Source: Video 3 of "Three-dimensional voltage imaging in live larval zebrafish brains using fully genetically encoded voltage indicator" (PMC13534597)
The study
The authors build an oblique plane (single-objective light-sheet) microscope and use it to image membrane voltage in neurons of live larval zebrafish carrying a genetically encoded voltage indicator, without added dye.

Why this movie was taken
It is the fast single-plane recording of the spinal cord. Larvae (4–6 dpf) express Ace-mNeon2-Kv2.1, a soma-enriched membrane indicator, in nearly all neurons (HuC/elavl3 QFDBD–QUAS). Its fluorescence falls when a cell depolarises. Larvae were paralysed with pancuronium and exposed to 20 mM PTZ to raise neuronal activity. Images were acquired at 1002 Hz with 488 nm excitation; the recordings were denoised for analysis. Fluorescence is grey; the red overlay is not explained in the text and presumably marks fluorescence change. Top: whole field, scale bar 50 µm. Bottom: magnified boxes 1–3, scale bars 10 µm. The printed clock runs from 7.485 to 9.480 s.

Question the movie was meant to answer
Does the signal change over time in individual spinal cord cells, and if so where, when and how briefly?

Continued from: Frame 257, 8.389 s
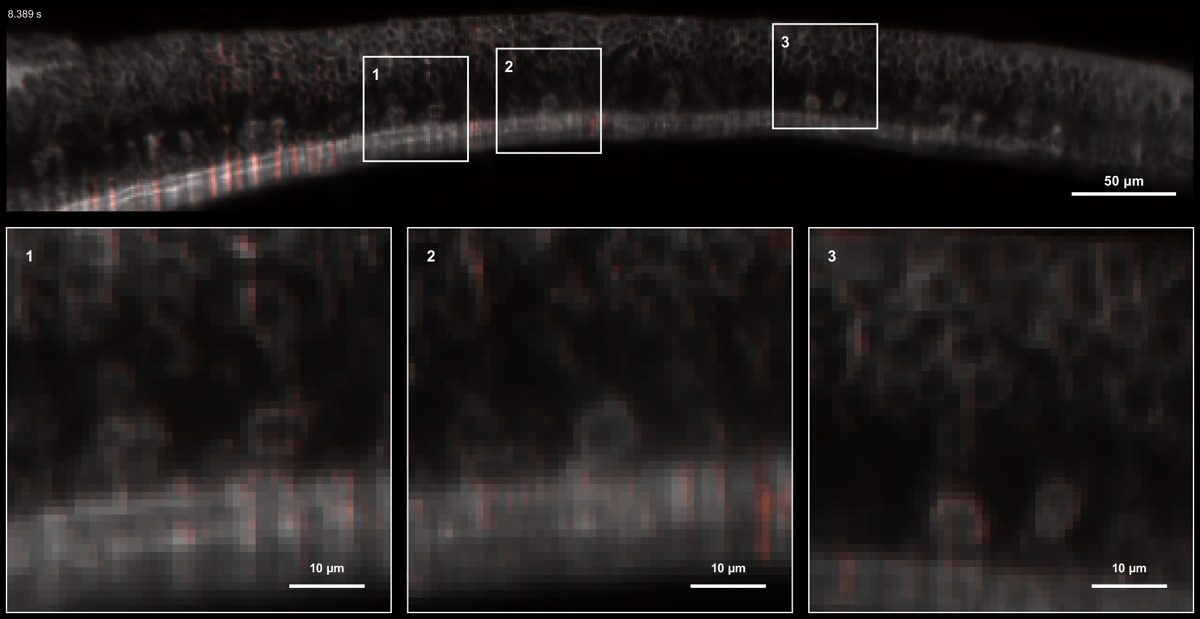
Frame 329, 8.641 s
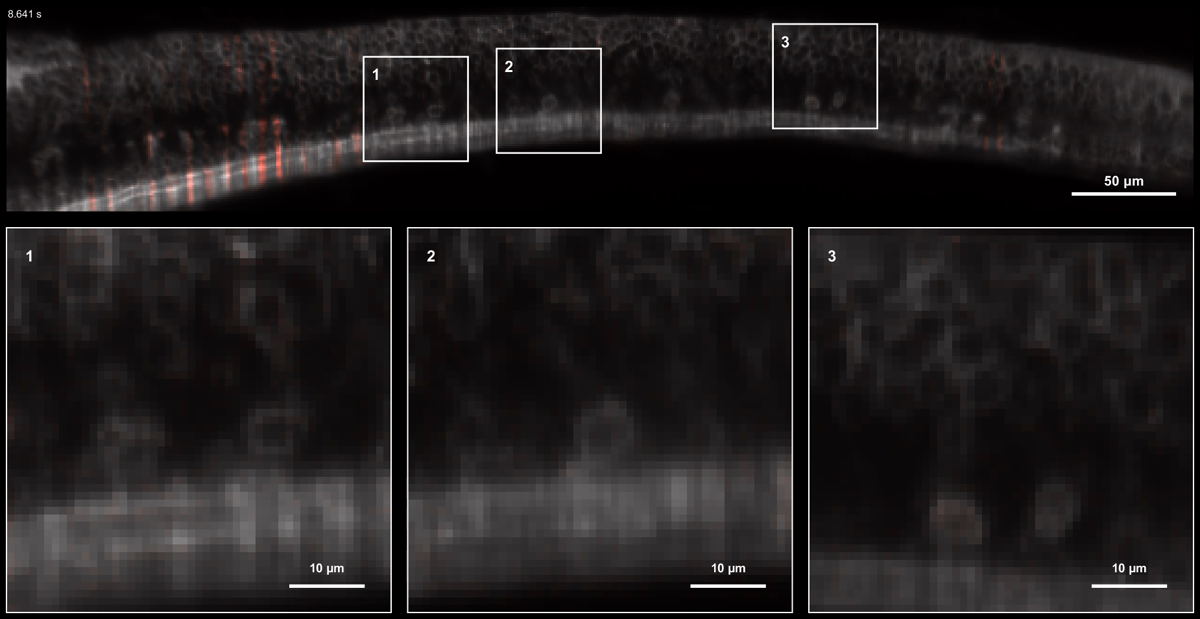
Several neurons fire single spikes, mostly at different moments. The box 3 neuron nearer box 2 fires at 8.414 s and again at 8.627 s, each time after its overlay has climbed for tens of milliseconds, and each time falling within about 5 ms. Its intervals so far are roughly 190-300 ms. The box 2 neuron fires at 8.535 s, with a weaker ring at 8.540 s. A large soma between boxes 2 and 3 fires at 8.410 s and 8.505 s, marked over its whole outline.

The climb before each box 3 event and the drop after it look like a membrane charging to threshold and then being reset. Intrinsic pacemaking or steady excitatory drive could do this. PTZ may be adding to that drive, but the movie has no recording without it.

The cell between the boxes and the box 3 neuron, about 65 µm apart, fire within 4 ms of each other near 8.41 s. One near-coincidence is not evidence of coupling, and the first cell's spike at 8.505 s has no box 3 counterpart. The small box 1 soma is also marked at 8.424 s, together with a band flash. The band otherwise keeps flickering briefly, unrelated to the spikes.

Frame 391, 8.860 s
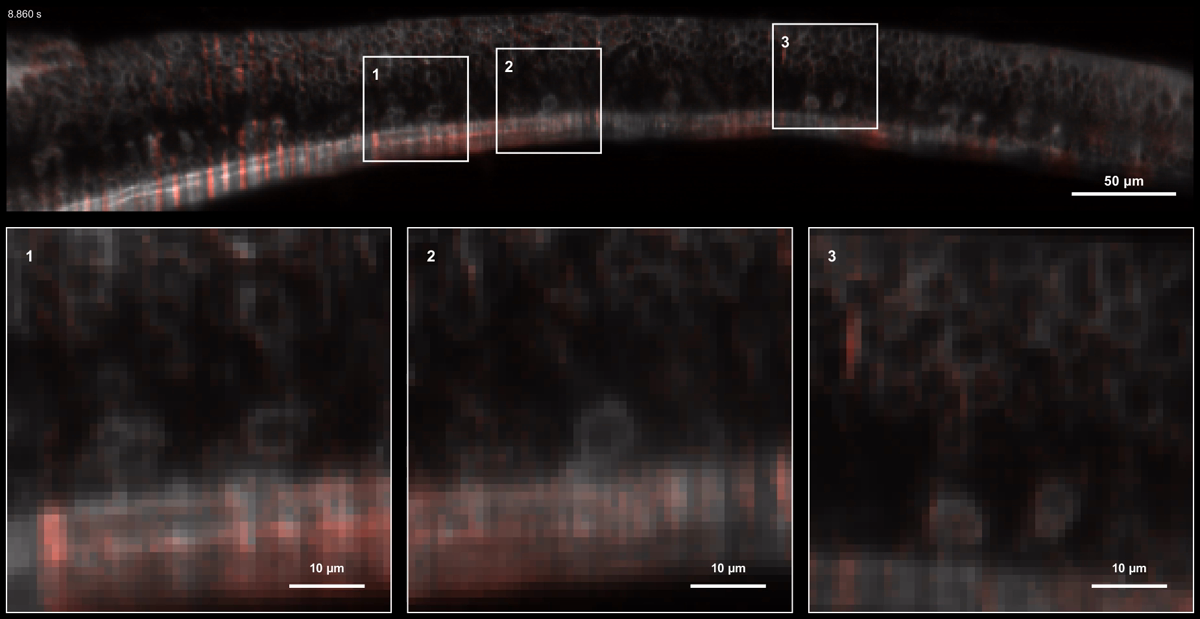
The box 2 neuron shows a clear climb to threshold and a spike. Overlay on its ring grows gradually from about 8.69 s, is weak but visible by 8.715 s, jumps to a strong signal around the whole ring at 8.732 s, and is back near its pre-spike level by 8.737 s. By 8.758 s it is at baseline. The tissue just outside the soma and the band beneath it stay unmarked, so the climb belongs to the cell. It would fit subthreshold depolarisation, from synaptic drive or from the cell's own currents, followed by a spike and potassium-channel reset. The event comes 197 ms after its last one.

The axon-rich band changes broadly at 8.860 s, with the dim fringe below it. It had already flashed at 8.849 s and darkened 1 ms later, so this is probably the next beat of the 11 ms light flicker rather than a volley in descending axons. The boxed somata do not respond.

Two slower signals remain. A patch at the end of box 2 nearer box 3 brightens for tens of milliseconds from about 8.80 s, and in box 3 a mark among small packed cells strengthens directly above a similar patch in the band. Shadows along the light path would line up like this.

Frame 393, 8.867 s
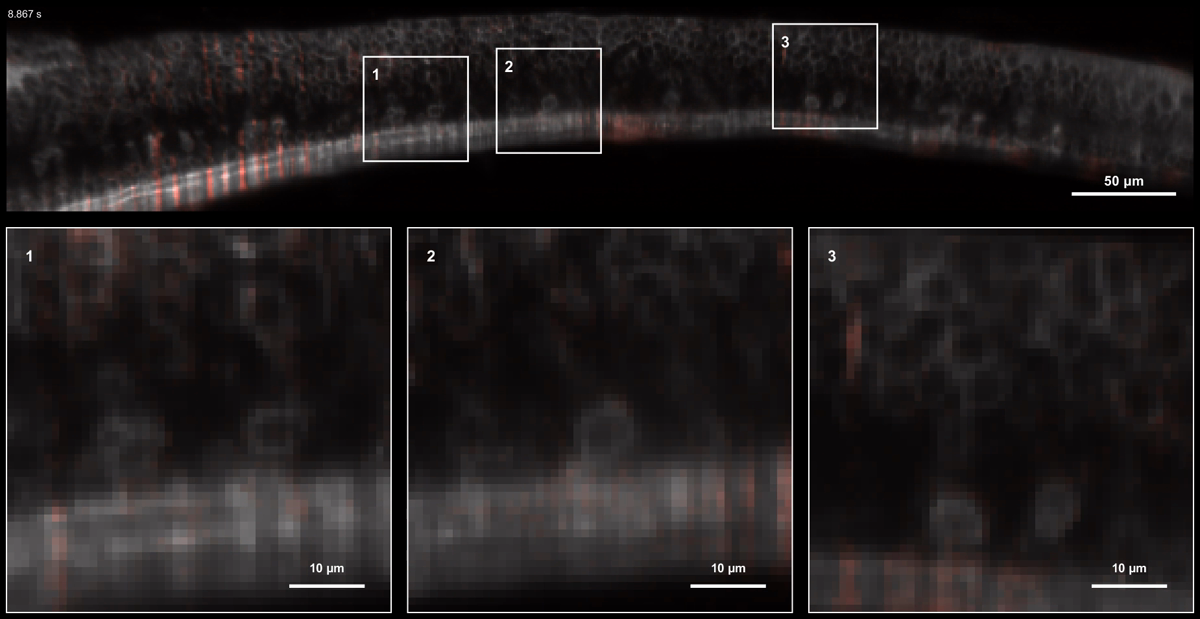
The axon-rich band in boxes 1 and 2 loses its broad signal within milliseconds: it is less than half as strong at 8.861 s and almost gone by 8.867 s. It weakens together along roughly 110 µm, too abruptly for tissue drift or focus change. Axons repolarising together after a volley could do this, but the dim fringe below the band fades with it, and brief flashes of this kind have recurred about every 11 ms. I therefore read it as flicker of the light or camera, not a population spike.

By 8.867 s, patches mark the band just beyond box 2 and under box 3. They do not form a wave travelling from box 1, and the one at the end of box 2 was already bright before the flash, so they are separate fluctuations.

The boxed somata stay quiet, giving no sign that a volley recruited them. The narrow box 1 block and the elongated box 3 mark persist, weakened, which suits a slower, non-spiking source.

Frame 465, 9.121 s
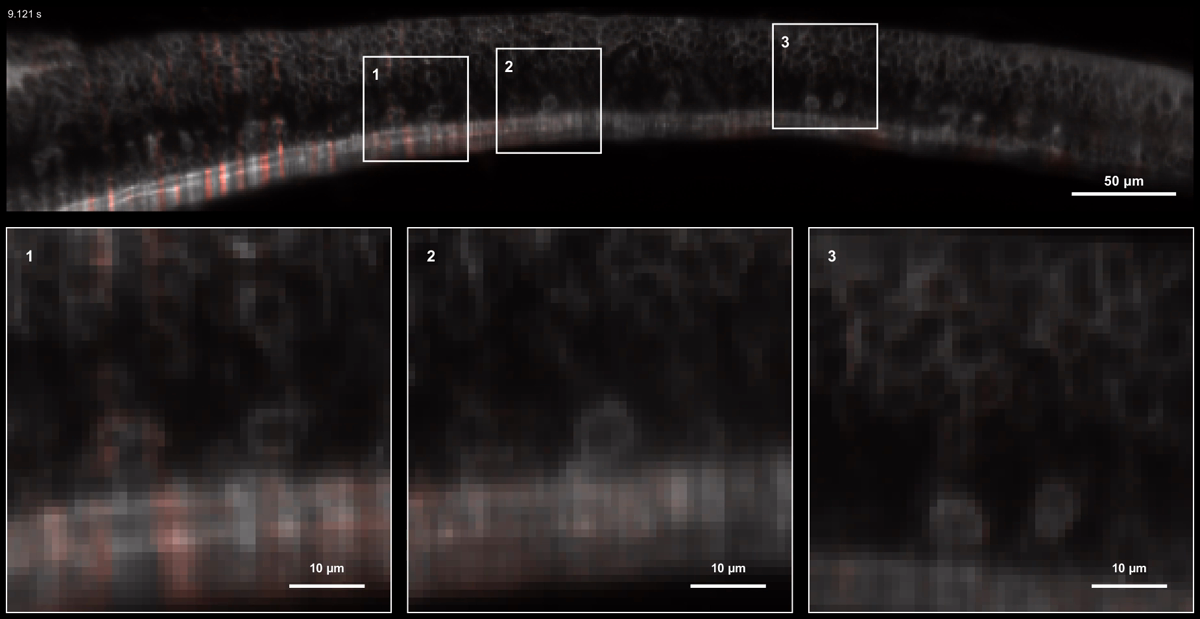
Neurons along the cord fire one after another within 90 ms, not together. The box 3 neuron nearer box 2 peaks at 8.918 s and is quiet by 8.928 s, when the small box 1 soma is marked for one frame, probably spiking. The large soma between boxes 2 and 3 peaks at 8.971 s. The box 2 neuron peaks at 9.007 s, after building from about 8.96 s, and is down by 9.018 s. The box 3 partner cell never joins in. Separate slow rhythms in each cell could produce such a sequence by chance; a spreading signal is not supported, because the order does not follow their positions along the cord.

Slow, non-electrical drift returns in box 1. From 8.951 to 9.121 s one streak moves about 9 µm along the band toward box 2, near 50 µm/s like the earlier ones, which again suits a passing blood cell shadowing the sheet. The soma above it is marked first on the side the streak reaches first.

The patches at the ends of boxes 2 and 3 that face each other stay put and brighten for tens of milliseconds. They lie about 90 µm apart, close to one body segment, so vessels between segments are a plausible source.

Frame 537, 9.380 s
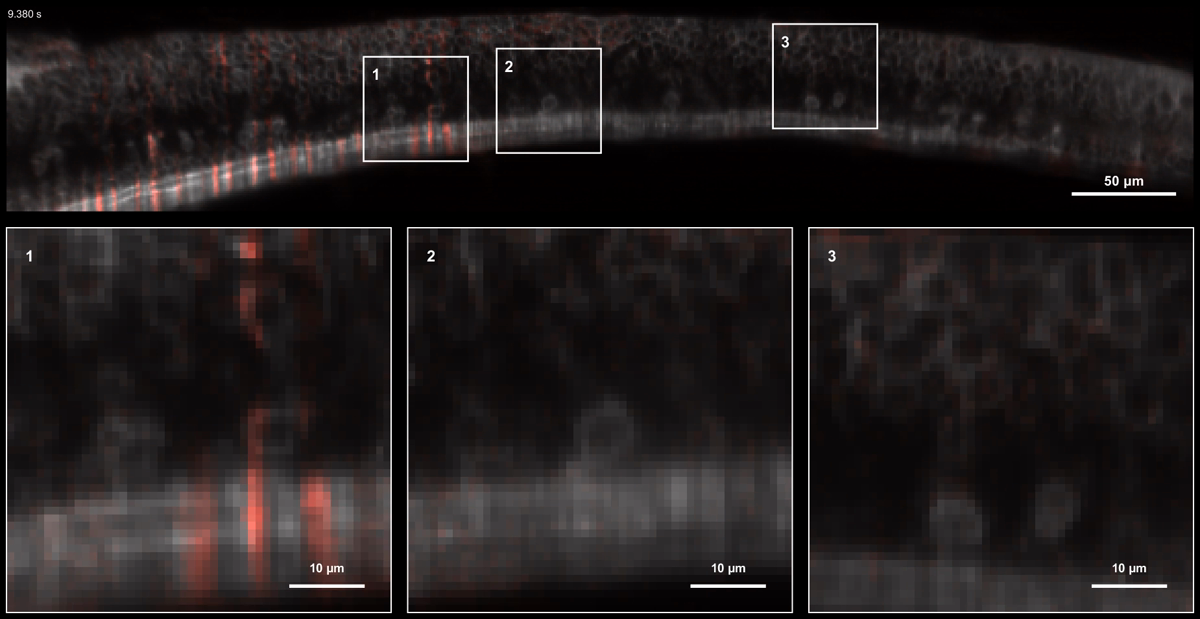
The same neurons keep firing singly and slowly. The box 3 neuron nearer box 2 fires at 9.227 s, after a rise over several tens of milliseconds, and is near baseline by 9.240 s. The large soma between boxes 2 and 3 is marked at 9.301 and 9.310 s, possibly two close spikes. The box 2 neuron's ring is marked at 9.325 and 9.331 s and quiet by 9.335 s; this peak is weaker and longer than its earlier ones, so a spike is likely but less certain. The box 2 and box 3 intervals, about 310-320 ms, are the longest so far, so PTZ is not driving these cells faster as the recording goes on.

In box 1, three streaks travel along the axon-rich band toward box 2. Each moves at roughly 40-55 µm/s, and by 9.380 s they lie 7-8 µm apart. The soma nearer box 2 is marked on its near edge at 9.290 s, closer to its middle by 9.332 s, and on the near edge again at 9.380 s as the next streak arrives. Depolarisation would not sweep across one soma twice, so these slow marks are not spikes; successive shadows from blood cells in file fit better.

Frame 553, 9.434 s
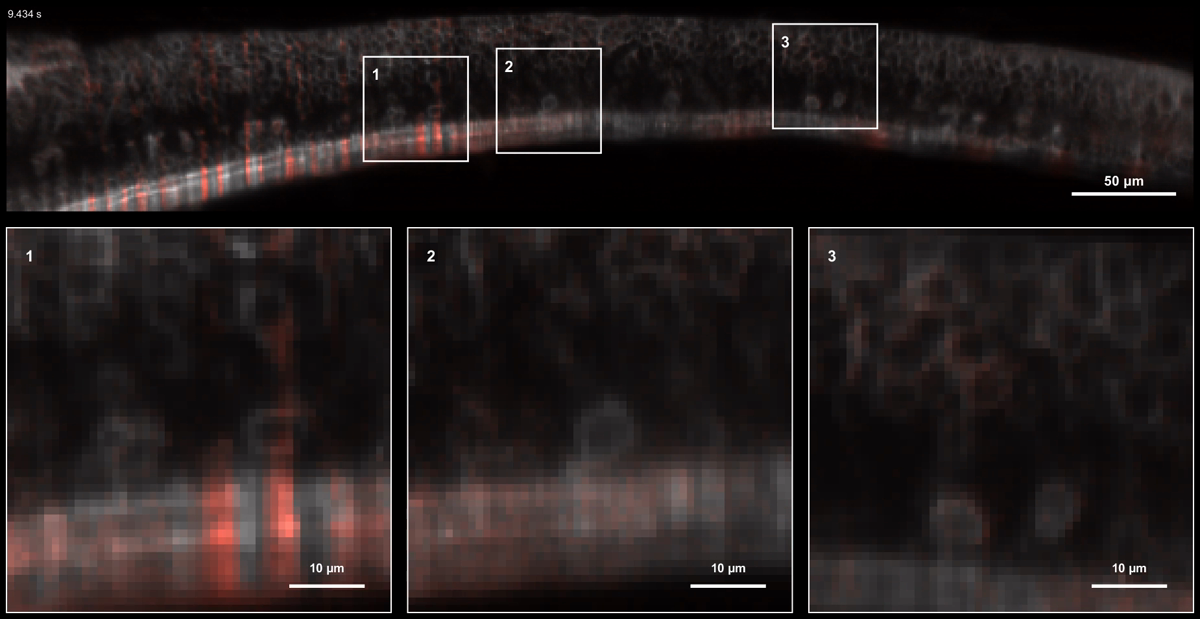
The neurons are between spikes, and none of the boxed somata fires over these 54 ms. The box 2 soma stays quiet, as expected so soon after its last event. The box 3 neuron nearer box 2 carries weak signal by 9.430-9.434 s; it last fired about 200 ms ago, so this may be depolarisation building again, though the level is close to flicker.

The axon-rich band flashes at 9.415, 9.426 and 9.437 s, about 11 ms apart, and also at 9.434 s. Between 9.426 and 9.427 s it loses more than half its signal, so the change does not persist as one long event. The fringe below and the tissue above change too. This again suits fluctuating light rather than a volley train or summed synaptic input, and the weak signal over small packed cells in box 3 at these moments is probably the same fluctuation.

The two trailing box 1 streaks advance 3-4 µm, roughly 50-70 µm/s, while the leading one fades. The middle one crosses the soma from near to far edge, again favouring shadows, perhaps from blood cells.

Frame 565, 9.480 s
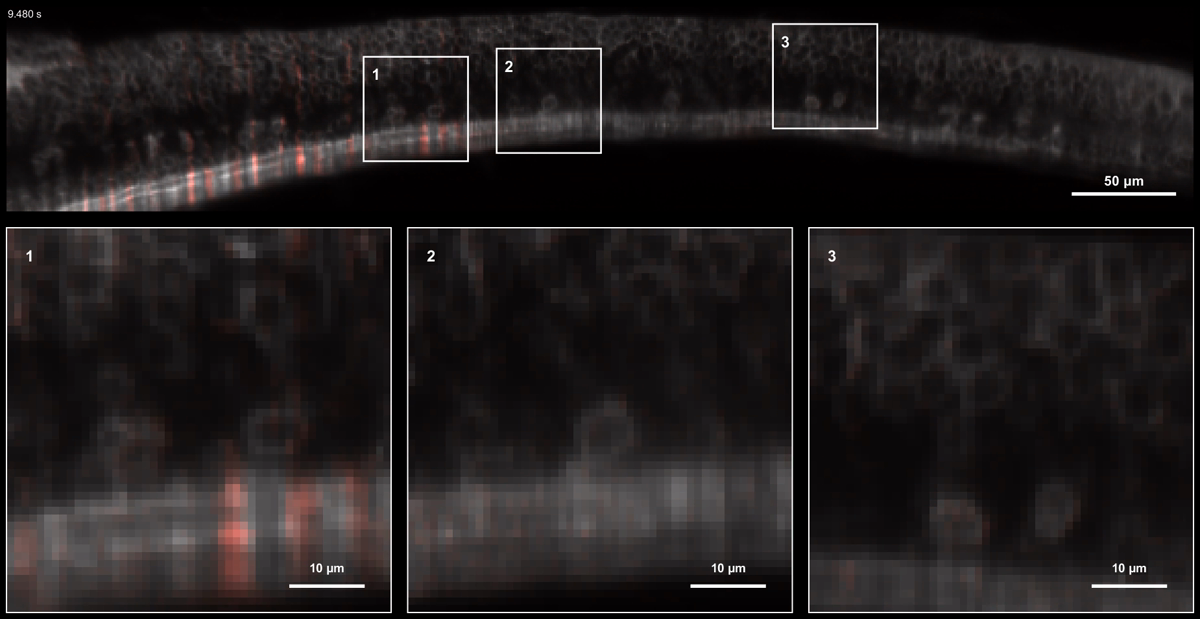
The box 3 neuron nearer box 2 depolarises sharply and probably fires, 223 ms after its spike at 9.227 s. Its membrane has only a faint trace at 9.441 and 9.448 s, strong overlay over nearly the whole soma at 9.450 s, about half of that at 9.455 s and almost none by 9.457 s. A rise within about 2 ms and a fall within about 7 ms suit a spike cut short by potassium-channel repolarisation. Its partner, the box 2 soma and the band beneath it stay nearly unmarked, so a shared light or focus change is unlikely. This cell has now fired about four times a second throughout without recruiting its partner, so PTZ has not synchronised the pair.

The axon-rich band stays dim from 9.455 s onward. Its flashes just before this event keep the rhythm they have shown between spikes too, so I do not take them as the input that triggered the cell.

The two box 1 streaks slow to roughly 30-45 µm/s. Uneven speed again suits blood-cell shadows, and the mark above the leading streak fades along with it.

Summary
Spinal neurons integrate excitation against GABA and glycine inhibition, and those crossing threshold fire spikes that potassium channels quickly end. Ace-mNeon2 dims with depolarisation, PTZ blocks GABA-A receptors, and pancuronium stops skeletal muscle while leaving central circuits able to fire. Here, a few neurons fired slowly and singly. The box 2 neuron gave nine events (7.530, 7.810, 7.850, 8.027, 8.301, 8.535, 8.732, 9.007 and, less surely, 9.325 s). The box 3 neuron nearer box 2 gave eight (7.700, 7.886, 8.187, 8.414, 8.627, 8.918, 9.227, 9.450 s), while its partner never clearly fired. Each cell fired about four times a second, and overlay usually climbed on the soma for tens of milliseconds before a spike and dropped after it. A soma between boxes 2 and 3 and, less often, box 1 cells also fired. No cord-wide somatic discharge appeared; remaining glycinergic inhibition might explain that. The axon-rich band mostly flickered with the light. Streaks drifting along it in box 1 at about 30-65 µm/s were too slow for axonal spikes and were probably blood-cell shadows.

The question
Yes. Signal changes briefly in individual cells, most clearly in the box 2 soma and the box 3 soma nearer box 2, at the times above, around the whole membrane. The soma between boxes 2 and 3 changes at 8.410, 8.505, 8.971 and about 9.310 s. In box 1 the soma nearer box 2 changes at 8.137 s, and a small neighbouring cell probably at 8.124, 8.424 and 8.928 s. Peaks mostly rise and fall within about 5-15 ms, while adjacent cells and tissue stay quiet. Frames are at most 10 ms apart, so few such events should be missed. The overlay is undefined and no traces are shown, so spike, subthreshold potential and sign of change remain unproven.

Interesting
1. The two most active neurons climb, spike and reset. Box 3 intervals are 186-309 ms (mean 250 ms); box 2 intervals are 177-318 ms apart from one 40 ms gap. Pacemaker currents or steady drive could do this. I am fairly sure of the pattern, unsure of the cause. Box 2 often fires 90-150 ms after box 3, but two cells with similar rates could do that by chance. Patch recording, cell-type reporters, strychnine and a recording without PTZ would test it.

2. The band's diffuse flashes fall on a strict rhythm of about 88 per second and its multiples, with a weaker 120 per second, and the non-neuronal fringe follows. I am fairly confident that most of this is light-source or camera flicker, not axon volleys. A voltage-insensitive fluorophore or a fluorescent slide under the same laser would settle it.

3. Streaks move in files in opposite directions from a point about 30 µm outside box 1, cross somata from one side to the other, and vary in speed. Other patches stay fixed at sites about 90-100 µm apart, near one body segment. Blood cells in a branching vessel and in vessels between segments would explain both; moving red cells cast such shadows in larval light-sheet imaging (PMC6158350). I am confident they are non-electrical, fairly confident about blood. Labelled erythrocytes (gata1 reporter), or briefly stopping the heart, would test it.

